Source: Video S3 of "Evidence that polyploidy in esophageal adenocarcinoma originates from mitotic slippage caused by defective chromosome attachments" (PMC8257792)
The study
The authors examine cell division in human cell lines from Barrett's esophagus (a pre-cancerous condition) and esophageal adenocarcinoma, and in tumour-derived organoids, to investigate how cells with extra chromosome sets arise in this cancer.

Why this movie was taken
It is one of a set of time-lapse recordings following chromosomes in individual living cells of different lines. This one follows a FLO cell, from an esophageal adenocarcinoma line that is p53-deficient and near-tetraploid. No drug treatment is described for these recordings apart from the dye. Left panel: brightfield (grey). Right panel: the same field with SiR-DNA, a live dye that labels DNA (magenta, Cy5 channel). Widefield imaging at 37 °C, one frame every 5 min; the printed clock runs from -80 to 245 min, with zero a reference point chosen by the authors. Scale bar 10 µm. Neighbouring cells are partly in view.

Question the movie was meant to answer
How do the shape, position and compaction of the DNA, and the shape of the cell, change over the recording, and what state is the cell in at the end?

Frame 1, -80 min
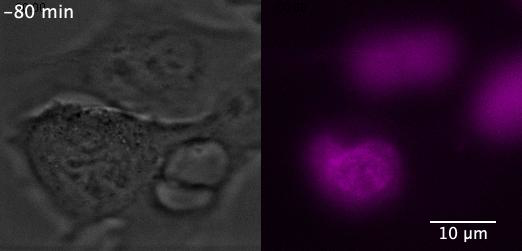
The cell at the centre, a p53-deficient, near-tetraploid FLO adenocarcinoma cell, is still in interphase or just entering mitosis: its DNA remains gathered in one nuclear region and no separate chromosomes can be resolved. SiR-DNA binds the DNA itself, so it reports how tightly and where the genome is packed. Here it is mottled rather than uniform, and brightfield shows short, worm-like threads in the nuclear area, which suggests that condensin-driven compaction may be starting (late G2 or prophase). The nucleus is uneven, a rounded main body with a blurred lobe on one side; this could be a lobed nucleus or a second one lying out of focus. The cell is broad and still anchored to its surroundings, so it has not fully rounded up. The neighbours' DNA is too defocused to stage.

Normally such a cell condenses its chromosomes, dissolves the nuclear envelope, rounds up, and aligns the chromosomes on a spindle. The spindle checkpoint delays anaphase until kinetochores are attached; sister chromatids then separate and cytokinesis makes two cells. Failure at any step can leave one cell with doubled DNA, and without p53 such a cell is more likely to keep cycling. The recording tests whether this cell completes that sequence.

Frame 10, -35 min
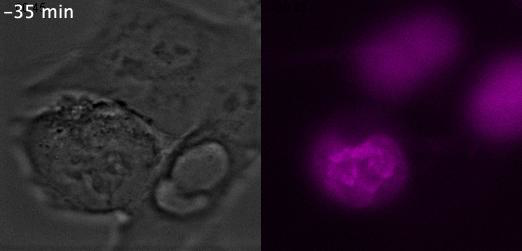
The cell is probably moving into mitosis: its chromatin is coarsening inside a nucleus that keeps its size, and the cell is starting to pull in its margins while remaining broad and angular. SiR-DNA has gone from fine mottling to coarse, bright strands and patches around darker gaps. Its texture contrast has risen by nearly half since -80 min, steadily from about -65 min, while the nuclear area stays near 90 µm². This supports the earlier suggestion of prophase: condensin and mitotic kinases probably compact the chromatin locally, though refocusing or deepening nuclear folds could add to the strands.

The DNA mass keeps its place and notched outline, with no plate or separated chromosomes, so the spindle has not visibly organised it. The envelope is unlabelled, so its breakdown cannot be timed; the dark gaps may be nucleoli or folds. The blurred side lobe now looks more continuous with the main body, favouring one indented nucleus without excluding a second.

The margin has pulled back from the adjoining cells, and the upper edge has become knobbly, probably through adhesion loss and actomyosin tension at the cortex. Forty-five minutes without alignment suggests a slow entry, but its true start is uncertain.

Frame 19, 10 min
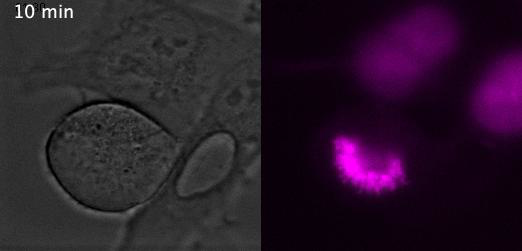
The cell has now committed to mitosis and reached prometaphase. After a slow prophase, its chromosomes compacted and gathered into a curved band within 10 minutes. At 0 min the chromatin still lined a smooth nuclear outline, with ring-like loops at one end; by 5 min that outline was frayed, so the envelope probably broke down in between. By 10 min the SiR-DNA is much brighter while the total signal of the cell has hardly changed, which fits the same genome packed into less space rather than easier dye access.

The band's ruffled outer edge is probably chromosome arms. Its hollow side probably faces the forming spindle, where microtubules draw kinetochores inward while arms are pushed out. A tilted ring, or a spindle with unseparated poles, could look similar; tubulin is unlabelled.

The cell rounded mainly from -5 to 0 min, keeping one point of contact beside its neighbour. The nuclear lobes merged into one outline, favouring a single nucleus. Before that, the coarse strands persisted to about -10 min and faded briefly by -5 min, as the nucleus widened from about 88 to 113 µm², so some of them were probably nuclear folds.

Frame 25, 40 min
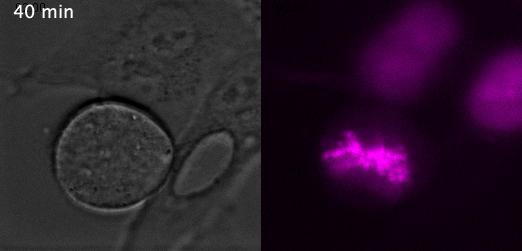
The cell remains in prometaphase: its chromosomes have reorganised from an arc into a rough band across the cell, but not a tidy metaphase plate. The arc first spread into a wider horseshoe by 20 min, broke into two main clusters by 25 min, then flattened and rejoined by 30-35 min. Because the gap closed and the cell did not furrow, this was rearrangement, not anaphase.

Probably the spindle poles moved apart and microtubules captured kinetochores from new directions, pulling the curved array toward an equator. This fits an earlier spindle with poles close together, though a ring turning in three dimensions could look similar. At 40 min, the band is forked, with blurred chromatin along one side. Extra poles could cause this, but so could unaligned chromosomes or a tilted plate.

The cell lost its pointed corner by about 20 min and is rounder. About half an hour after probable envelope breakdown, incomplete alignment is not yet clear evidence of an arrest; unattached kinetochores would keep the checkpoint active.

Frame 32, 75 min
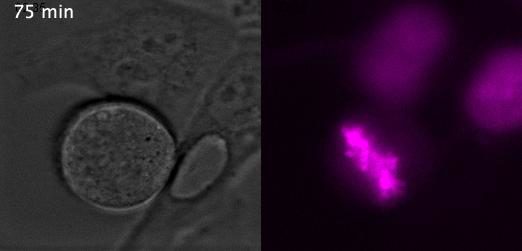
The cell has reached a late-prometaphase or metaphase-like state: its chromosomes now form a compact but uneven plate, while the spindle has probably turned within the cell. The band straightened by 45 min, broadened from 50 min and opened into a dim, patchy oval by 60 min. It then narrowed quickly, and by 70-75 min was bright and slanted steeply relative to its earlier direction.

Most likely a tilted plate swung partly face-on and then edge-on as cortical dynein pulled astral microtubules. This makes tilt a better explanation than extra poles for the blur at 40 min, though temporary loss of alignment followed by recongression could look similar.

A notch and a side bulge show that the plate is still irregular. Over an hour after probable envelope breakdown, neither sister separation nor a furrow is visible, suggesting a prolonged, probably checkpoint-maintained mitosis. The blunt corner beside the neighbour has softened further, leaving the cell nearly spherical.

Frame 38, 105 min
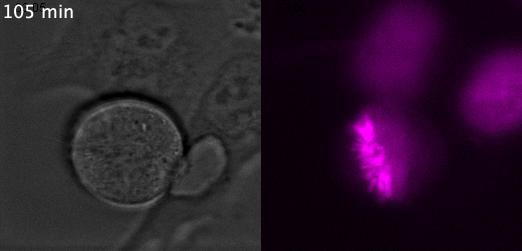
The cell is still held in mitosis, with its chromosomes in an uneven plate that keeps being reshaped rather than dividing. The plate thinned in the middle into two lobes at 85 min, thickened by 90 min, and narrowed again by 95-100 min. Its tilt swung back and forth and is steeper at 105 min. Spindle rocking and kinetochore pulling probably explain this, so the brief gap was not sister separation.

At 105 min, fine threads, probably chromosome arms, project from one face of the plate. A SiR-DNA haze, growing since about 100 min, spreads from the other face. It could be chromatin out of focus as the plate tilts, or the first hint of sisters parting in depth; two separate sets are not resolved, so anaphase cannot be called.

The cell stays round and unfurrowed, though its border with the small neighbour has roughened. Roughly 95-105 minutes after probable envelope breakdown, the delay is clearer, and persistent checkpoint signalling remains the likely, but unmeasured, cause.

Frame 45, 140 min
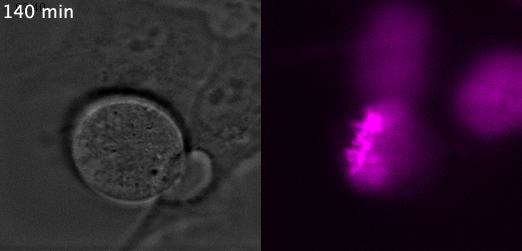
The cell remains in a prolonged mitosis: its chromosomes are still condensed and its spindle is probably still turning, with no division visible. The plate swung from a slant at 105-110 min to nearly upright by 120-130 min, then leaned the opposite way by 140 min. It thickened at 115-120 min, when a small knot of chromatin lay briefly beside it, perhaps a chromosome not yet held at the equator. Arms still fringe its outer face.

The haze facing the cell's interior strengthened by 140 min and now curves from both ends of the bright strip. This is probably the out-of-focus part of a tilted disc or ring; chromosomes scattering as cohesion weakens could look similar. Correction: the haze at 105 min now looks unlikely to have been early anaphase, because sister sets should have resolved within these 35 minutes.

The cell stays round and unfurrowed about 130-140 minutes after probable envelope breakdown, consistent with continued checkpoint signalling and an anaphase not yet triggered. Less of the small neighbour is visible because the rounded cell now overlaps it: its outline can be followed within the cell's edge, so it need not have shrunk.

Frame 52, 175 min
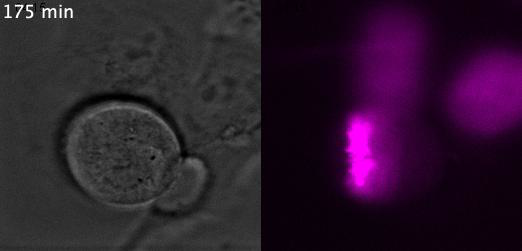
The cell is still in mitosis, but its chromosomes have ended this interval in the most compact plate for some time, with no sister separation. At 145 min one end of the array hooked inward. The array then curved, and by 165 min had spread into a dimmer, patchy arc with a gap. Within 10 minutes it swung upright and became a thick, bright bar about 12 µm long and 5 µm thick, so the gap was not anaphase.

The SiR-DNA haze beside the strip fell by about a third to a half as the bar formed. This strengthens the tilted-disc explanation: the spindle probably turned the plate edge-on, bringing blurred chromatin into focus. Scattering from cohesion loss is now less likely, though real recongression may have contributed.

The plate lies about 3 µm off-centre, away from the small neighbour, so the spindle is probably eccentric. The cell remains unfurrowed about 165-175 minutes after probable envelope breakdown. A compact plate could precede anaphase, but small bulges remain and checkpoint silencing cannot be seen here.

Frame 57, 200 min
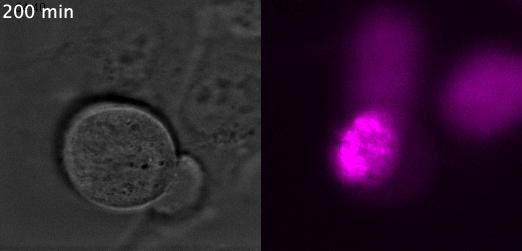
The cell's chromosome plate is breaking open, although no two separate sets and no furrow are visible. The plate stayed a compact bar through 180 min, leaned and slid slightly outward by 185 min, and broadened from 190 min. Its thickness grew from about 5 µm at 180 min to about 8 µm at 195-200 min, while its length fell slightly, from about 12 to 11 µm. Bright strands now fill the side where there had been only SiR-DNA haze.

Two readings compete. The spindle may have turned again, swinging the plate partly face-on, as it did at 55-60 min. Or the cell may be attempting anaphase, with sister chromatids pulled apart unevenly so that part of the chromatin moves toward the cell's interior. The broadening after a thick, bright plate fits that attempt, and so does a slight lengthening of the cell across the plate, to about 13-15% longer than wide; the overlap with the small neighbour makes that last measure weak.

The chromatin is still bright and coarse, so decondensation is not evident yet. About 195-200 minutes after probable envelope breakdown, completed anaphase is not seen, but the compact plate has not simply persisted.

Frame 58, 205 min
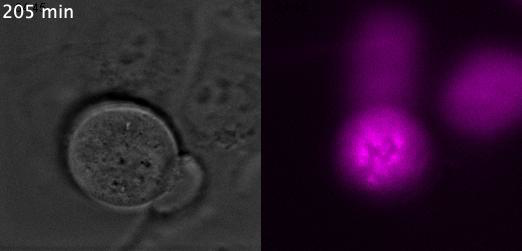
The cell has lost its plate without dividing: within 5 minutes its chromosomes have gone from an eccentric oval mass to a broader, nearly circular one. The mass shifted about 2.5 µm toward the cell's centre, its area grew from about 66 to 92 µm², and its edges and texture lost much of their contrast. SiR-DNA now shows broken patches around darker gaps, inside a wide haze.

A face-on plate alone explains this poorly. When the plate probably opened face-on at 55 min it covered about 66 µm² and its chromosomes stayed crisp, whereas here they are blurred although neighbouring nuclei and brightfield detail have kept their focus. The chromatin is therefore probably spread in depth. An attempted anaphase, with sisters pulled apart partly along our line of sight, would do this, as would chromosomes dispersing from a failing plate. A thick plate tilting at the same time remains possible.

No second set is resolved and no furrow appears, although a furrow in that orientation would be hard to see. Decondensation is unlikely to explain so abrupt a change by itself, but it could follow if the cell is leaving mitosis.

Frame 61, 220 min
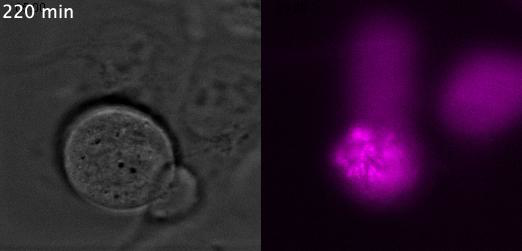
The cell is still rounded and undivided, and its chromosomes no longer form a recognisable plate. The mass was broadest and most blurred at 210 min, at about 100 µm². Clumps then sharpened from 215 min on the side away from the small neighbour, and by 220 min that side had a knobbly edge, probably of chromosome arms, while the opposite side stayed hazy.

A completed anaphase along the viewing axis now looks unlikely: after 15 minutes the chromatin is still one mass, with no second set or furrow. An anaphase that began and failed is not excluded, because sisters that part incompletely would also remain one mass. The clumps show that chromatin is not uniformly decondensed, but its edges are still softer than at any time in the plate stage. That could be early decondensation or chromatin lying out of focus; no smooth nuclear outline has formed, and kinase activity cannot be seen here.

Tilting may have brought one side into focus. However, no edge-on bar has returned since about 185 min, so chromosomes drifting from the equator, after a failed separation, cohesion fatigue or spindle weakening, is the better explanation about 215-220 minutes after probable envelope breakdown.

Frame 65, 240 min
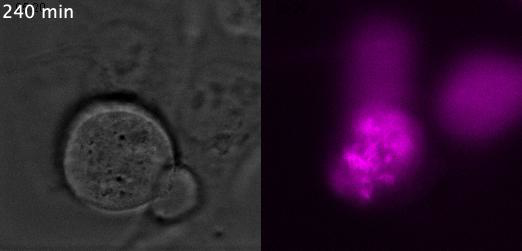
The cell remains undivided, and its chromosomes are drifting apart rather than simply tilting. At 225-230 min the chromatin broke into separate bright clumps, one protruding at the edge. By 235 min short, rod-like pieces stood out, and by 240 min the mass had lengthened from about 11 to 14 µm into a ragged, slanted array, with small pieces at one end and a smoother, rounded lobe at the other.

The blurred part moved from the side facing the small neighbour to the lobe, so the array is probably still turning. Rotation alone, however, should have brought back an edge-on bar, and none has appeared for about 55 minutes. In other human cells, long metaphase delays end with cohesion failing on some chromosomes, a few masses leaving the plate first (PMC3149067). Here the whole plate opened within about 15 minutes, which fits a failed attempt at separation at least as well; neither sisters nor spindle poles are resolved.

The chromatin has regained some contrast since 210 min but stays less sharply bounded than in the plate. Early decondensation, as in mitotic slippage, is therefore plausible about 235-240 minutes after probable envelope breakdown. The lobe's smoothness may instead be defocus, and no nucleus or respreading marks a completed exit.

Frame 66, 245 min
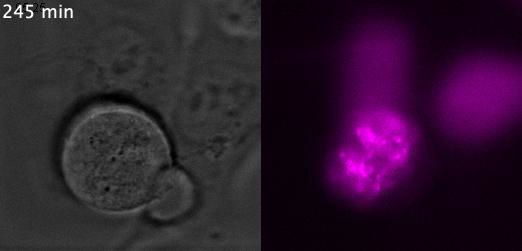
The cell ends the recording undivided, its chromosomes dispersed through a ragged mass about 13-14 µm long. Within 5 minutes the smooth lobe has partly resolved into bright SiR-DNA clumps, so its smoothness at 240 min was probably mostly defocus. Separate clusters now lie around darker gaps, with small knobs, probably chromosomes or their arms, along the side facing the small neighbour.

The mass covers about twice the area of the edge-on plate at 180 min, and its edges are about a third less sharp. Orientation and depth account for some of this, so the frames establish loss of the plate more firmly than loss of compaction. Failed separation followed by drifting chromosomes and early decondensation, the start of mitotic slippage, is the most coherent reading of the last 50 minutes. Scattering through cohesion fatigue or a failing or multipolar spindle, with the cell still arrested, could look similar.

The cell remains round and unfurrowed about 240-245 minutes after probable envelope breakdown, and no smooth nucleus or respreading is visible, so any exit is unfinished. Completed slippage would leave one cell with doubled DNA, which loss of p53 makes more likely to be tolerated. Death or late division has not been seen; eventual fate and ploidy remain unknown.

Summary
In mitosis, a cell condenses its chromosomes, captures them on spindle microtubules and aligns them; the checkpoint holds anaphase until kinetochores attach. This p53-deficient FLO cell started spread and anchored, with DNA in one nuclear region (-80 min). Its chromatin coarsened, the cell rounded (-5 to 0 min), and the nuclear outline frayed between 0 and 5 min, probably marking envelope breakdown. Bright, compact chromosomes formed an arc, then a rough band (40 min) and an uneven plate (about 70-75 min). The plate repeatedly broadened and narrowed while changing direction, probably because the spindle was turning. A compact bar at 175-185 min opened to about 8 µm thick by 195-200 min, then within 5 minutes became a broad, blurred central mass (205 min), probably an attempted anaphase that failed. No edge-on plate returned, and by 225-245 min the chromatin drifted into ragged, dispersed clumps. No furrow or resolved sister sets appeared in about four hours. Checkpoint signalling probably held the long plate stage, but neither it nor the spindle was labelled.

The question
The movie answers this largely, apart from the final fate. It shows rounding and compaction (-80 versus 40 min), an off-centre, changing plate (140 min), a broad central mass (205 min) and dispersed, softer-edged clumps in a round, undivided cell (245 min). The end state is best read as failed division with mitotic slippage beginning. The authors' movie legend reads it the same way: an initial attempt to enter anaphase, then chromosomes that drift and decondense. The frames show the lost plate and the drift clearly. The separation attempt and the decondensation are inferred, because a turning plate and chromatin out of focus can look similar, and no smooth nucleus or respreading is visible. Later fate, ploidy and the cause of failure remain unknown.

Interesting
Alignment was achieved, then lost from about 190 min. In other cells, cohesion fatigue starts with a few chromosomes leaving the plate (PMC3149067); here the whole plate opened within about 15 minutes, so failed separation fits at least as well. I am moderately confident. SiR-DNA itself can cause chromatin bridges that obstruct segregation under imaging light (PMC10509460), so the dye may have contributed, although another FLO cell filmed with it did divide. Labelling kinetochores, spindle poles and cyclin B, with a dye-free histone marker, would separate these.

The plate kept changing direction while the cell stayed nearly round. Poorly anchored astral microtubules or uneven cortical dynein pulling could cause this. I am fairly confident that something rotated, but not why. Labelling poles and dynein-anchoring NuMA, then perturbing NuMA, would test it.

The small "neighbour" shows no distinct SiR-DNA signal, although it changes shape and comes to overlap the mitotic cell. It may be a DNA-free fragment, bleb or vacuole rather than a cell, so the earlier name was too firm. Its DNA could lie out of focus; confidence is moderate. A membrane dye with DNA z-stacks would show whether it is nucleated or connected.

